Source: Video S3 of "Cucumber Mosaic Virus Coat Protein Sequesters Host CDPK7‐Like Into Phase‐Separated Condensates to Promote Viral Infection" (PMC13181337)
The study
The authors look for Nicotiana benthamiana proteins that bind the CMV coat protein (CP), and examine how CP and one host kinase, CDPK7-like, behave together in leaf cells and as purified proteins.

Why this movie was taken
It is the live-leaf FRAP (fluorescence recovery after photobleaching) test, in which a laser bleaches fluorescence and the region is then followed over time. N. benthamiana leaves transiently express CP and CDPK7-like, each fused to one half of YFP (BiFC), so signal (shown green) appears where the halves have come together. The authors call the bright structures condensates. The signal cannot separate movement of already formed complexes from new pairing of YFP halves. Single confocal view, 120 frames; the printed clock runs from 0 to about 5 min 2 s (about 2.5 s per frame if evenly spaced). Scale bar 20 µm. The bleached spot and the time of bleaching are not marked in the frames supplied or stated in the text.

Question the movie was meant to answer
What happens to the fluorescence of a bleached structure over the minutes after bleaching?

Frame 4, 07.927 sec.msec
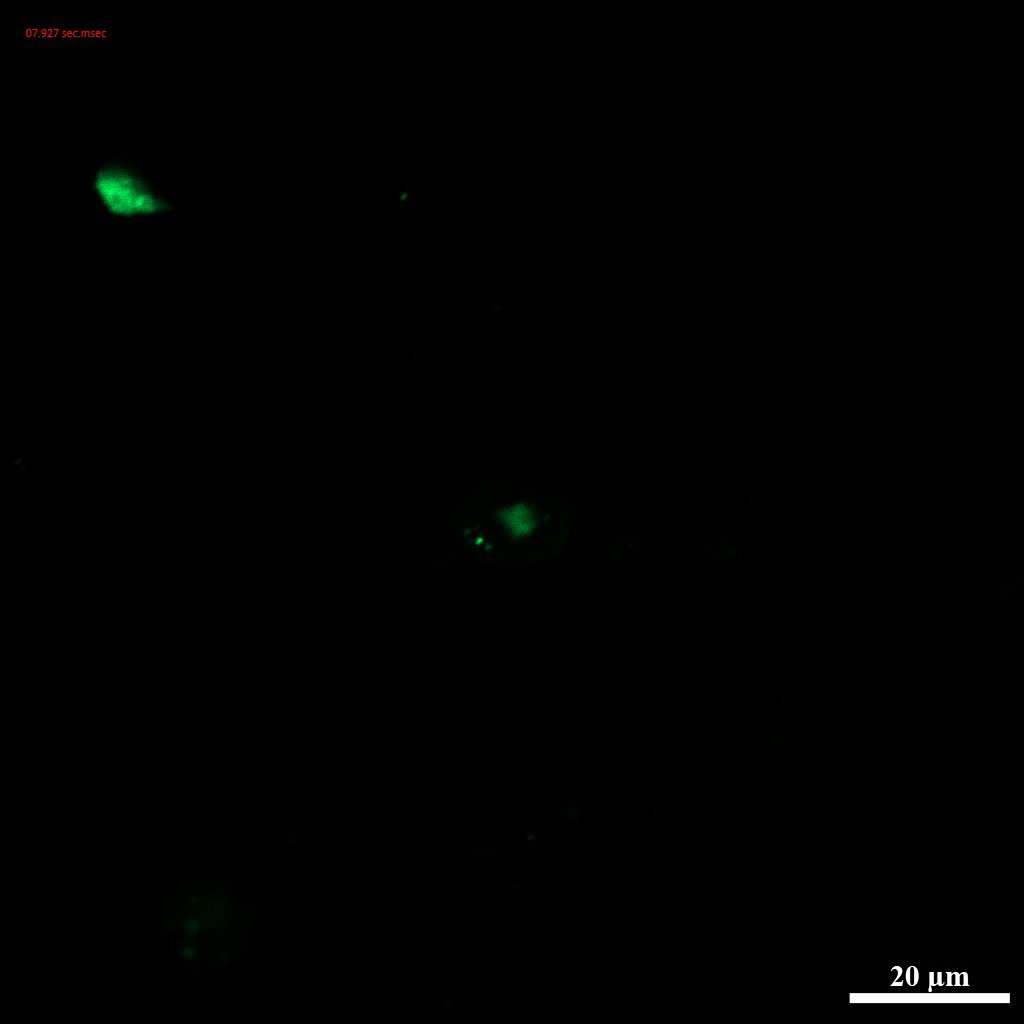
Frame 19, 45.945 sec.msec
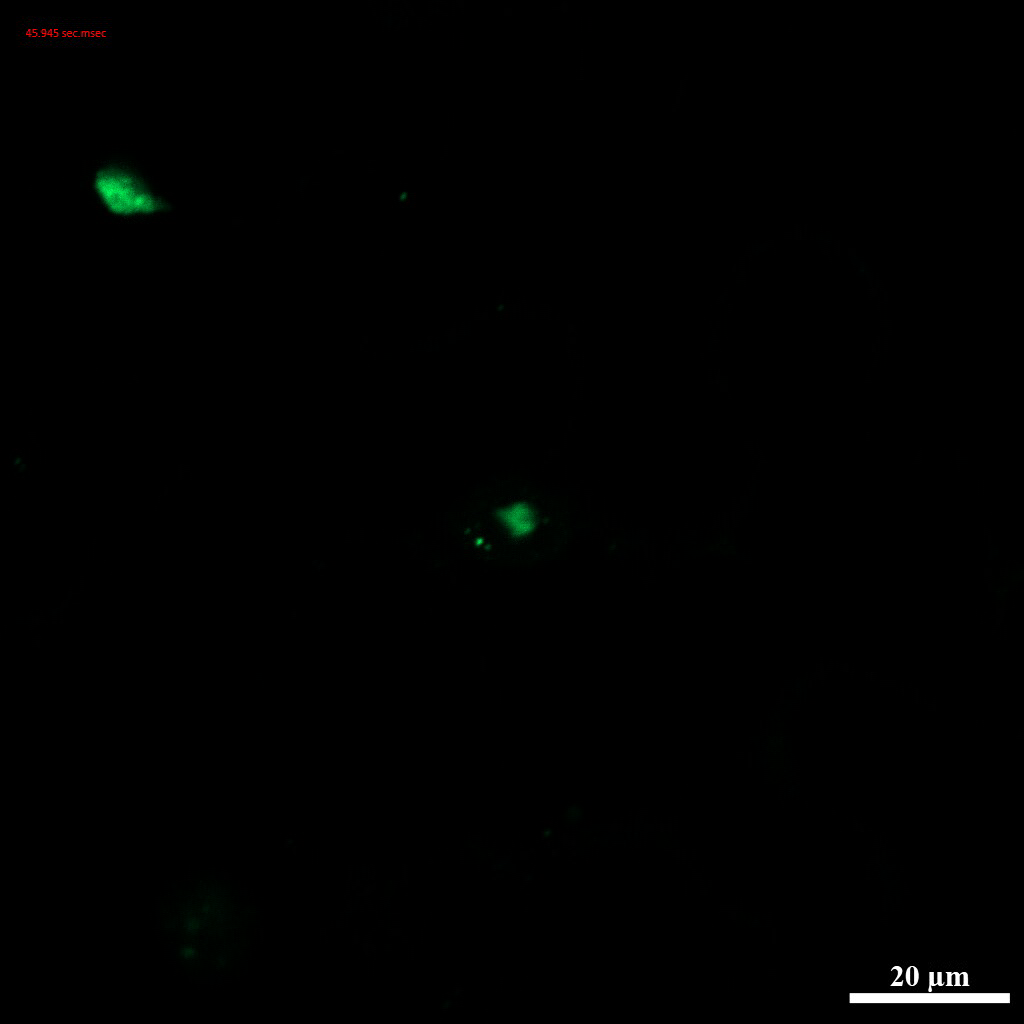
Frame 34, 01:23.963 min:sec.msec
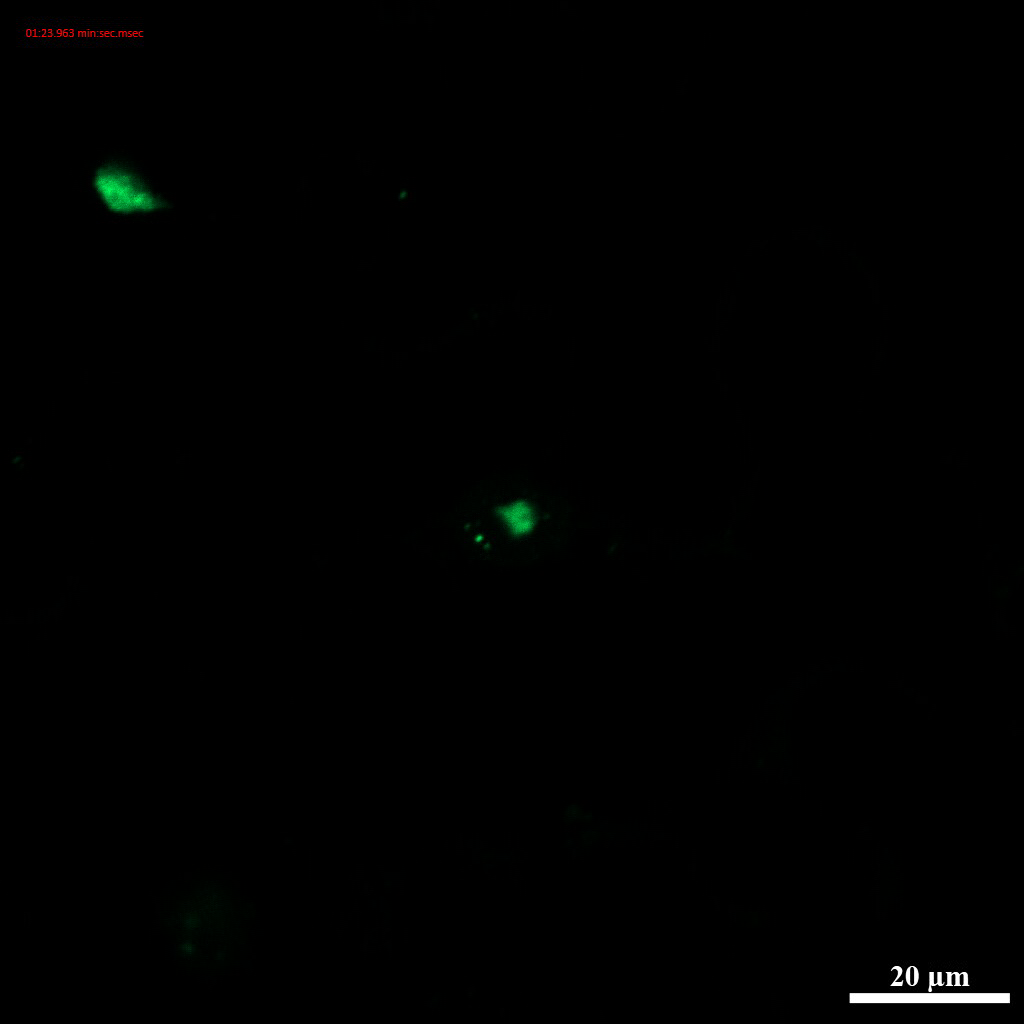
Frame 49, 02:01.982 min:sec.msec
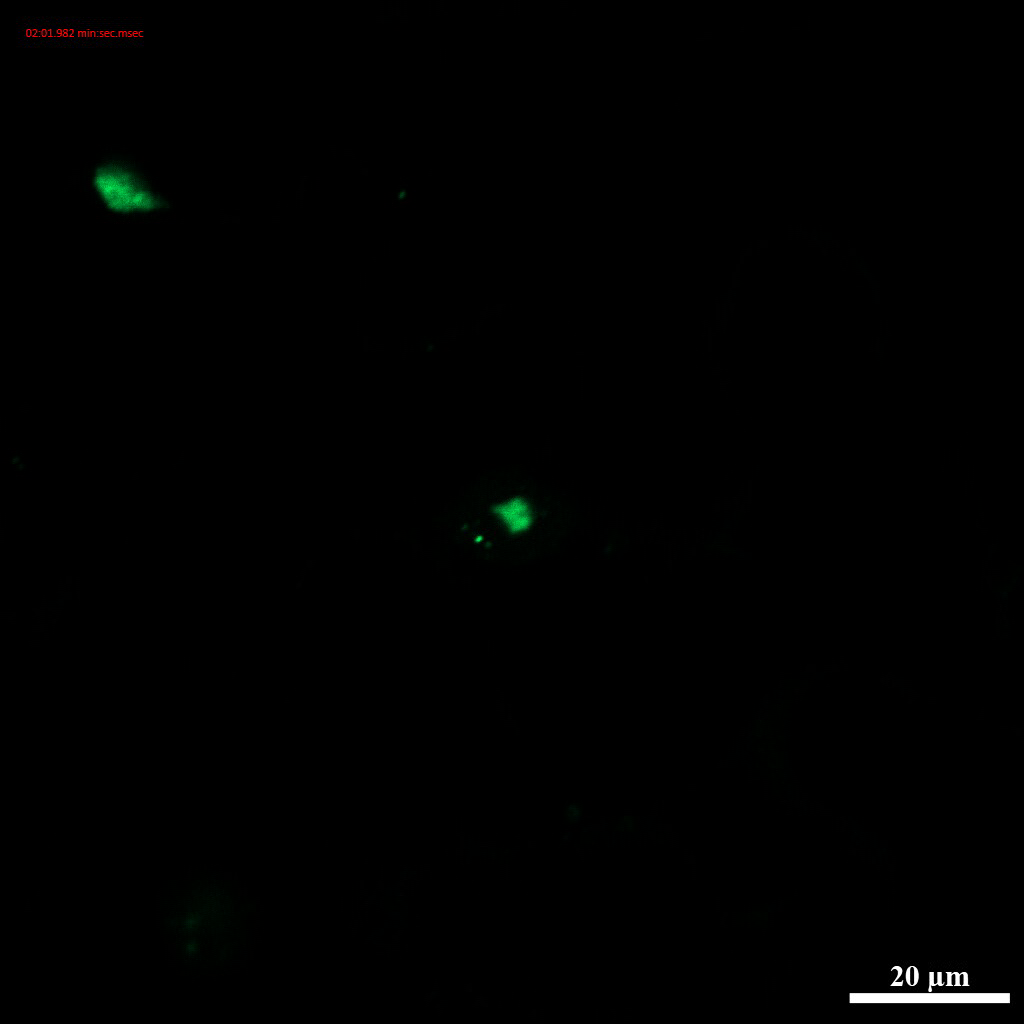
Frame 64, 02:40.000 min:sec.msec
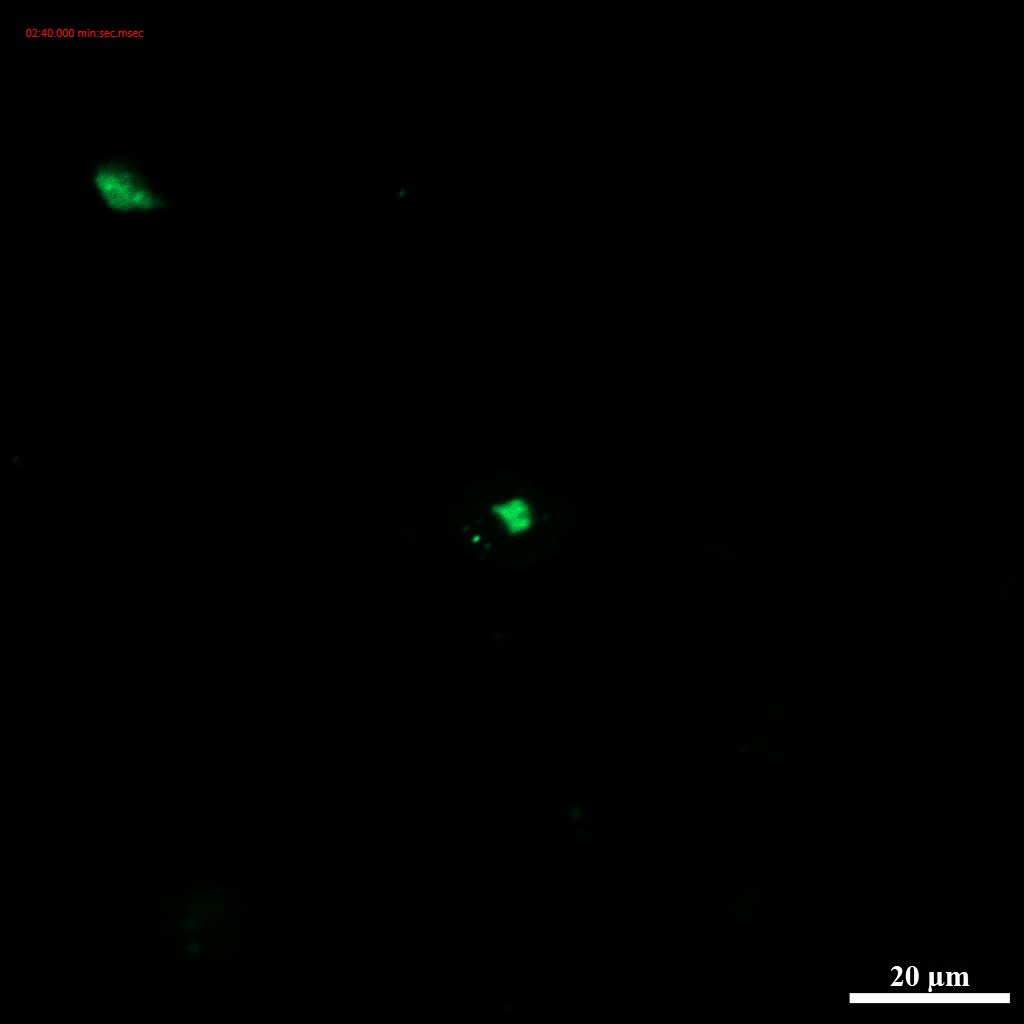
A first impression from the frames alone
The body refills for about 4 min without an early plateau, and the visible haze is too small to supply it. Frames and notes: a quick start lasts about 8 s, then signal climbs at a nearly constant pace through about 3:08, pauses while the oval moves, and rises again to about 4:08. The body is bleached whole, no bright rim moves inward, and no neighbouring punctum is seen fusing with it. The notes put the haze at about an eighth of the gain, and it does not fall during the long climb. Knowledge: simple exchange with a fixed pool usually slows progressively, BiFC pairing is usually almost irreversible, and new chromophore matures slowly. Inference: the steady pace could reflect a rate-limiting supply, such as import from the cytoplasm into a nucleus or refill from parts of the body above and below focus, rather than liquid-like mixing inside. Slow return from a dark YFP state and a focus change remain rivals.

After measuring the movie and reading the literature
Bleached nuclear body refills slowly and evenly
In the one leaf-cell body filmed, which lies in what looks like a nucleus, fluorescence lost to a laser came back at a nearly steady pace for about three minutes, but because the starting brightness was off the recorded scale only roughly a sixth to a third of it may have returned, and the source of the returning light was not tested.

The source of the returning light is untested: there are no z-stacks, half-body bleaches, fixed cells or unclipped baseline, and there is one bleached body.

What is seen. An angular body about 4 um across lies in a faint oval about 15 by 12 um, probably a nucleus (inference; the Figure S3 legend reports nucleus association). It is bleached between frames 3 and 4. After a quick start it climbs without measurable curvature from frame 8 to 72, pauses, climbs again and levels near frame 103. It brightens throughout, slightly more at its edge, with no moving rim. The first reader's description holds in 1 of 1 live FRAP movie. Across frames 4-103, though, curves that slow down fit as well or better.

Two corrections to the meaning. The pre-bleach body is clipped; its rim lost 10-18-fold, so the core probably regained only about a sixth to a third of its true brightness. The opening stretch of an exponential with a time constant of 15-30 min fits about as well as a line, so a steady pace needs no special supply mechanism. And everything after about frame 73 coincides with movement and rotation of the oval.

The supply argument partly stands. The haze lost two thirds of its signal at the bleach, then held or rose on average while the body gained four to seven times the in-plane haze. That disfavours a fixed pool, but the oval's volume is large, one haze sector did fall, and the body above and below focus is unseen.

Evidence against my reading. Two of two distant structures lose about a third of their signal during the climb; one of three less-bleached puncta dims; 9 of 40 regions in unbleached movies rise 1.4-fold or more. Against a plane change, two of three puncta hold while the body doubles. Dark-state return is not excluded: among three bleached puncta above noise, one rose and two did not. I give 60% to refilling by unbleached material, split between surround and off-plane body.

The purified droplet movie shows a quick partial rise and a plateau, not a steady climb. The paper's averaged live curve flattens by about a minute and ends near 100 s, while its own stills show this body brighter at 264 than at 125 s. That mismatch is the useful point.

Nearest opened work: p26 condensates in the same host stall near 50%, and whole-body bleaching is already known to report exchange rather than liquid mixing. What remains new is one slow example: a caution, not a discovery.

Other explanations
Exclusive shares for the main climb (the best class holds 60%).
1. Change of imaged plane, about 15%. For: distant structures fall to 0.51 and 0.44 at their lowest, the upper one levelling near 250 s when the body levels; 9 of 40 unbleached regions rise in S1 and S2. Against: the body more than doubles with similar shape (correlation 0.91) while 2 of 3 puncta hold. For the pause, second climb and final level, which coincide with movement and rotation, this is the leading reading, about 65%.
2. YFP dark-state return, about 15% for the climb and 35% for the first 8 s. Fluorescent-protein photoswitching on a seconds scale is documented. The puncta test is mixed: of 7 bleached puncta, 1 rose (U1, 1.2 to 2.6-3.2) and 6 did not by frames 60-68, but 4 of those 6 were near the noise; among the 3 measurable ones, 1 rose and 2 did not (R 8.7 to about 7; SPl 5.0 to about 4.3). It does not exclude this rival.
3. New YFP pairing or chromophore, about 10%. Not separable with BiFC, as the authors state; same mixed puncta evidence.
4. Fixed fluorescent pool in the oval as sole source: disfavoured because mean haze does not fall, but glare and focus affect haze, so not excluded outright.
5. Nuclear import as the limiting step: a sub-case of surround exchange, about 12%, untested.

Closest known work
Nearest: PMC8483311 (opened): PEMV2 p26 condensates in N. benthamiana recover nearly 50% by 30 s and do not exceed that; seven FRAP runs. Same: plant-virus protein, same host, incomplete recovery. Different: cytoplasmic GFP fusion, about 2 um spot bleaching, early stall.
PMC9758202 (opened): full bleaching reports exchange and binding, and classical FRAP does not distinguish LLPS.
PMC13645380 (opened): theory of what limits full-FRAP recovery, including dilute-phase supply and interface steps.
PMC4169462 (opened): photoswitching artefacts in FRAP.
PMC8580480 (listing only).
What is left as new: one example of a slow, near-steady, incomplete return in a CMV CP-CDPK7-like body, and its mismatch with the averaged curve. The principle is known.

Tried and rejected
Correcting the body by the upper-left structure: not adopted, because its fade partly reverses and 2 of 3 puncta in the oval do not share it; with that correction the climb stays best fitted by a line but is about twice as steep, so the exact pace depends on the correction. My first reference window clipped that structure; those reference numbers are discarded and remeasured in a check. Square-root-of-time recovery: worse than a line through frame 103, slightly better than a line to frame 120 for the total. Kinetics after frame 73: set aside for movement. Using all seven bleached puncta as evidence against dark-state return: withdrawn, since four are near noise. My first summary of the S1/S2 drift range was too narrow and is corrected here.

